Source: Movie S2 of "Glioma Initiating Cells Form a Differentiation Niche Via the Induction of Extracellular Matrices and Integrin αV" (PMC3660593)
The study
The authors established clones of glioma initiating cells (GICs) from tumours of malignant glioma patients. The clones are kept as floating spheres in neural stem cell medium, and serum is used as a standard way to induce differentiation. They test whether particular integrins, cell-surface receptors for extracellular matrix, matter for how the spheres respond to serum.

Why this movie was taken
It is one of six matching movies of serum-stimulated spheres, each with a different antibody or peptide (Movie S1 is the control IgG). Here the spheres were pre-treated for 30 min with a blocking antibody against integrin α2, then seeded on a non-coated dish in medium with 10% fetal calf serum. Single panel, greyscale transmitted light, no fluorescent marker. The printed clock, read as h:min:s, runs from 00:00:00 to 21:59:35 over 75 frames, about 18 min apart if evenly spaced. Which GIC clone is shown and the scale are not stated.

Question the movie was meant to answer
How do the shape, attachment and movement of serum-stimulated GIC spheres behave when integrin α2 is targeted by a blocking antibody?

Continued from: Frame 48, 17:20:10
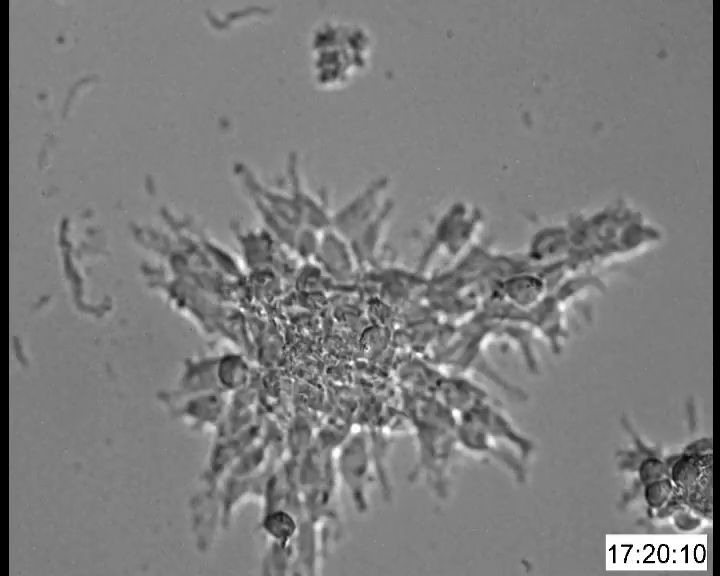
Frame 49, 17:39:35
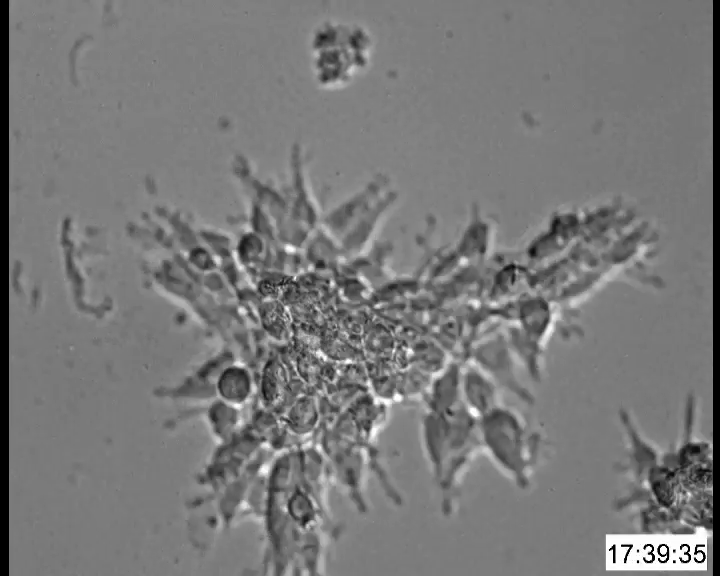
The basal cells on the lower wedge side are thickening into distinct, individually polarised bodies. What was a joined, frayed fan now shows several broad, pear-shaped bodies that taper to narrow tips, as if actomyosin gathers each body between its adhesions. Narrow links still join them to the mound, beside a wider gap. The focus lies above the dish, so thin lamellae could still bridge these cells unseen, and the bodies need not be separating. The wedge's cells sort into parallel rows with little net advance at the front.

On the opposite flank, the rounded cell persists and becomes a larger, smoother sphere. This makes mitotic rounding more plausible than death, but no division is visible. Two smaller rounded cells stand out nearby. The rounded cell of the lower chain is smaller and angular, and lies over broad flat cells, which fits partial respreading or being carried inward.

The smaller sphere keeps both spike tips in place, and one spike's base widens into a wedge. A cell body is probably entering it, so spreading may be starting there too, despite α2 blockade.

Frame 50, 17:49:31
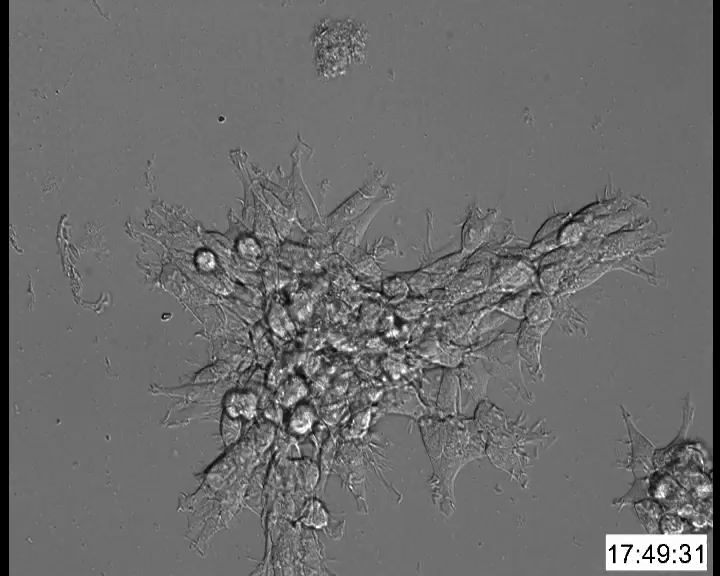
The basal cells are thin, well-spread and mechanically joined, a state that this sharp refocus toward the dish reveals rather than one that arose in ten minutes. The outgrowth tips stay almost where they were, but they now end in fine spikes and small ruffles, the kind of structures that actin-rich fronts make elsewhere. The pear-shaped bodies on the lower wedge side belong to a broad, flat sheet with smooth, inward-curving edges between its tips. Such edges suggest contractile tension between lasting adhesions. Some earlier necks and loosening of the mound may also have been partly focus effects.

Many upper cells remain rounded and piled up, so flattening is incomplete. The large sphere on the opposite flank, smooth ten minutes ago, is now two-lobed with a notch in its outline. After its rounding, cleavage is the likeliest reading, although blebbing or overlapping cells are not excluded. The two smaller rounded cells persist.

The smaller sphere now shows flat, triangular cells leading to its fixed tips, strengthening the case for late anchoring and spreading despite α2 blockade.

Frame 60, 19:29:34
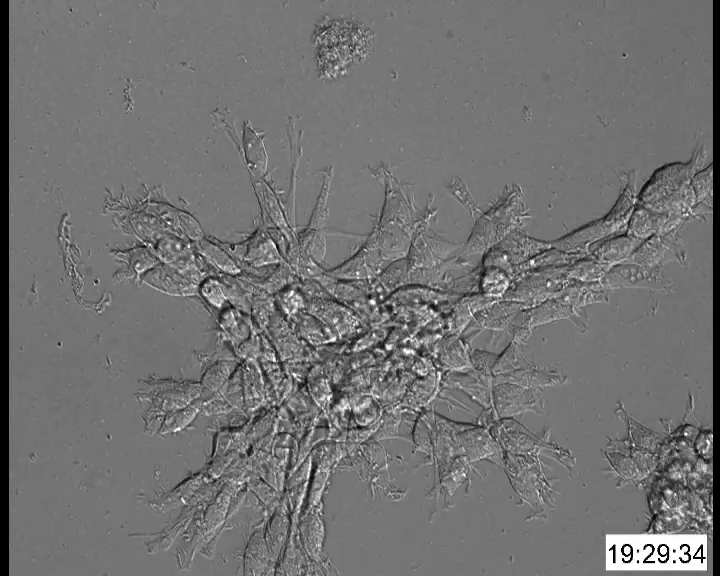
The sphere is changing from a mound with a skirt of spread cells into a network of migrating cell strands. The piled, rounded upper cells give way by 19 h to a lower weave of flat, spindle-shaped cells, with a thicker core remaining. Upper cells are probably moving into the basal layer as cohesion loosens, with actomyosin pulling bodies toward gripping tips.

The wedge front advances throughout, a little faster than before, and leaves the view at about 19 h as its base narrows into a slender file. On the upper side, a cell body appears far out along a lengthened process; gaps widen, yet thin strands still bridge cells, so no clear detachment occurs.

Cells also divide while they disperse. The two-lobed cell gives way by 17:59 to two adjacent bodies, which flatten by about 18.3 h, so cleavage is likely. In the wedge, a second cell is round by 18:19 with a bar across it, possibly its aligned chromosomes, and two elongated bodies take its place by 18:39. A rounded cell nearer the upper side persists for well over an hour, so not every round cell is clearly mitotic.

The smaller sphere's basal fan broadens beneath piled cells. α2 blockade therefore still permits extensive, connected outgrowth here.

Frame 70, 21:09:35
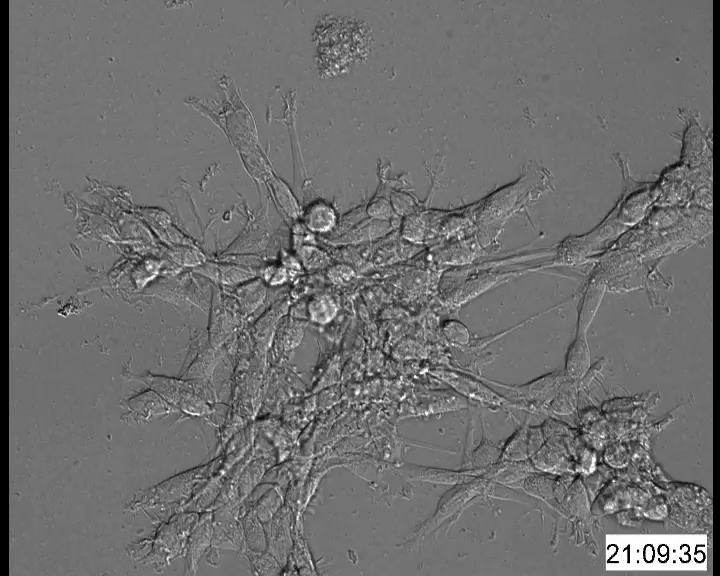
The glioma cells are converting the mound into a broad, perforated network that now joins two spheres. The core thins to a flat, granular layer, and a cell-free opening appears beside it by about 21:00. Upper cells have probably supplied the spreading sheet; the opening may reflect tension or simply cells moving off. On the upper side, separate tapered cells merge by 20:19 into a sheet of close-packed oval bodies, as followers fill gaps behind the fronts.

The smaller sphere's fan comes tip to tip with the main sphere's nearest outgrowth at about 20:19 and is joined to it by 20:29. Its body then shifts inward and loosens into distinct cells along that bridge; traction through new cell–cell contacts could explain this, alongside its own crawling. Between the wedge and the same outgrowth, cells already touch across a narrow gap from about 19:30. As the arms diverge, these contacts are drawn out by 20:39 into one slender strand around a widening gap, and a cell body lies within it by 21:09. Cohesion is thus both made anew and kept under stretch.

Several strongly rounded cells appear, including a close pair at 20:49. Division is plausible, but cleavage is not resolved there. With α2 blocked, both spheres spread and connect.

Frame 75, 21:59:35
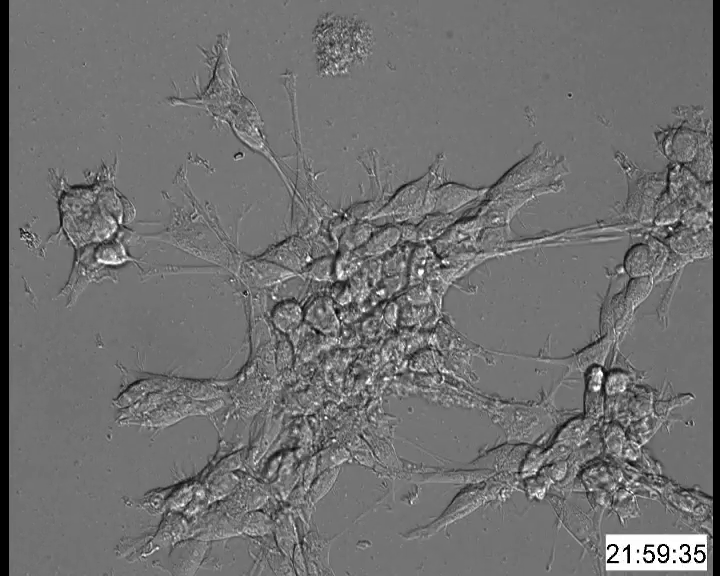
The glioma network is pulling inward at its centre while its arms keep moving out. The opening beside the core closes by about 21:29, so it was transient. Cells then bunch into a thicker, bumpier core as gaps between arms widen and the connection to the wedge narrows to taut strands. Actomyosin pulling against anchored tips and neighbours could explain both.

Near the upper side, one leader advances, its body sliding outward until a thin tail remains. On the opposite flank, a spread sheet gathers from about 21:39 into a compact, spiky clump joined by fine strands: near-separation, perhaps of a group, but not clear detachment. Cells are also dividing. A large round cell at the upper side persists until 21:39 and splits into two parallel bodies at 21:49, then flattens; beside the smaller sphere, a cell rounds at 21:19, turns irregular and is two bodies by 21:49.

By 22 h, α2 blockade has not prevented late attachment, spreading or migration here, so other receptors probably suffice if blockade was effective. Nor does it appear to slow them: the control IgG sphere reaches a similar star of connected strands at the same time, with no greater spread.

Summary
The glioma spheres behave as a contest between cell–cell cohesion, which keeps them round, and cell–dish adhesion, which pulls them flat. Serum probably tips the balance by supplying adhesive proteins such as fibronectin and vitronectin, and by making cells protrusive. The main sphere starts compact and round (00:00), bristles by 5.5 h while still shifting, and by 8.8 h extends longer processes, one of which keeps its tip in place. Cells spread beneath the mound by 10.5–11 h, and outgrowth is nearly all round by 13.7 h. From 11 to 17.3 h the wedge front advances almost steadily, by about an eighth of the sphere's starting diameter per hour, while bodies behind it contract, respread and follow, probably through actomyosin pulling on lasting adhesions. The mound meanwhile gives up cells and flattens. A refocus at 17:49 reveals thin, joined cells, so some earlier shape changes were partly optical. Several cells appear to divide on the way (17:59, 18:39, 21:49). A smaller sphere, held by its first lasting tip from about 16 h, spreads later and meets the main one near 20.3 h. By 22 h, long strands link both spheres around a thicker core.

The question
With integrin α2 targeted, the main sphere still attaches, loses its round shape and sends out polarised cells, mostly in connected groups. Frames at 13:00, 15:30 and 17:20 show progressive outgrowth, and 21:59 shows a wide network with no clearly detached spread cell. Set beside the study's other movies, this looks like the control rather than a block. The IgG sphere follows the same course and is, if anything, slower: at 19:29 its covered area is about 3.9 times its starting value, against about 6.3 times here, although both outgrowths run past the view. A sphere given the DGEA peptide, generally used against α2β1–collagen binding, also spreads, though late. By contrast, the sphere given anti-αV stays round and only about 1.5 times its starting area at 22 h, and the one given GRGDTP about 1.2 times at 20 h. So αV- or other RGD-binding integrins are the likelier grip. Other work on glioma initiating cells reports that serum raises fibronectin secretion and membrane integrin αV, and that RGD peptide inhibits their differentiation [PMC10958118]. The limits are that each condition shows one or two spheres of different starting size, so small differences in rate mean little, and that no movie shows whether α2 was fully or lastingly blocked.

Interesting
First, cells stay tethered as they disperse, separate spheres join (20:19 onward), and contacts between diverging arms are stretched into strands rather than lost. Retained cell–cell adhesion may support chain migration. The links are clear, but their nature is not. Cadherin staining or blockade, and cutting strands with a laser, would test adhesion and tension.

Second, the wedge's outer cells neck and refill repeatedly between 14:50 and 17:20 while their front advances at an almost even pace. This could be cyclic actomyosin contraction behind durable adhesions. I am moderately sure, because focus and cell overlap may contribute. Labelled myosin and paxillin, with a myosin inhibitor, would test it.

Third, the smaller sphere gains its first lasting tip about seven hours after the main one. Size, cell state, later settling (it drifts into view only at 8.8 h) or a local cue from the larger sphere could set this delay. The delay is visible, but its cause is a guess. Size-sorted spheres, plated alone or in pairs on defined fibronectin or vitronectin, would separate these explanations.

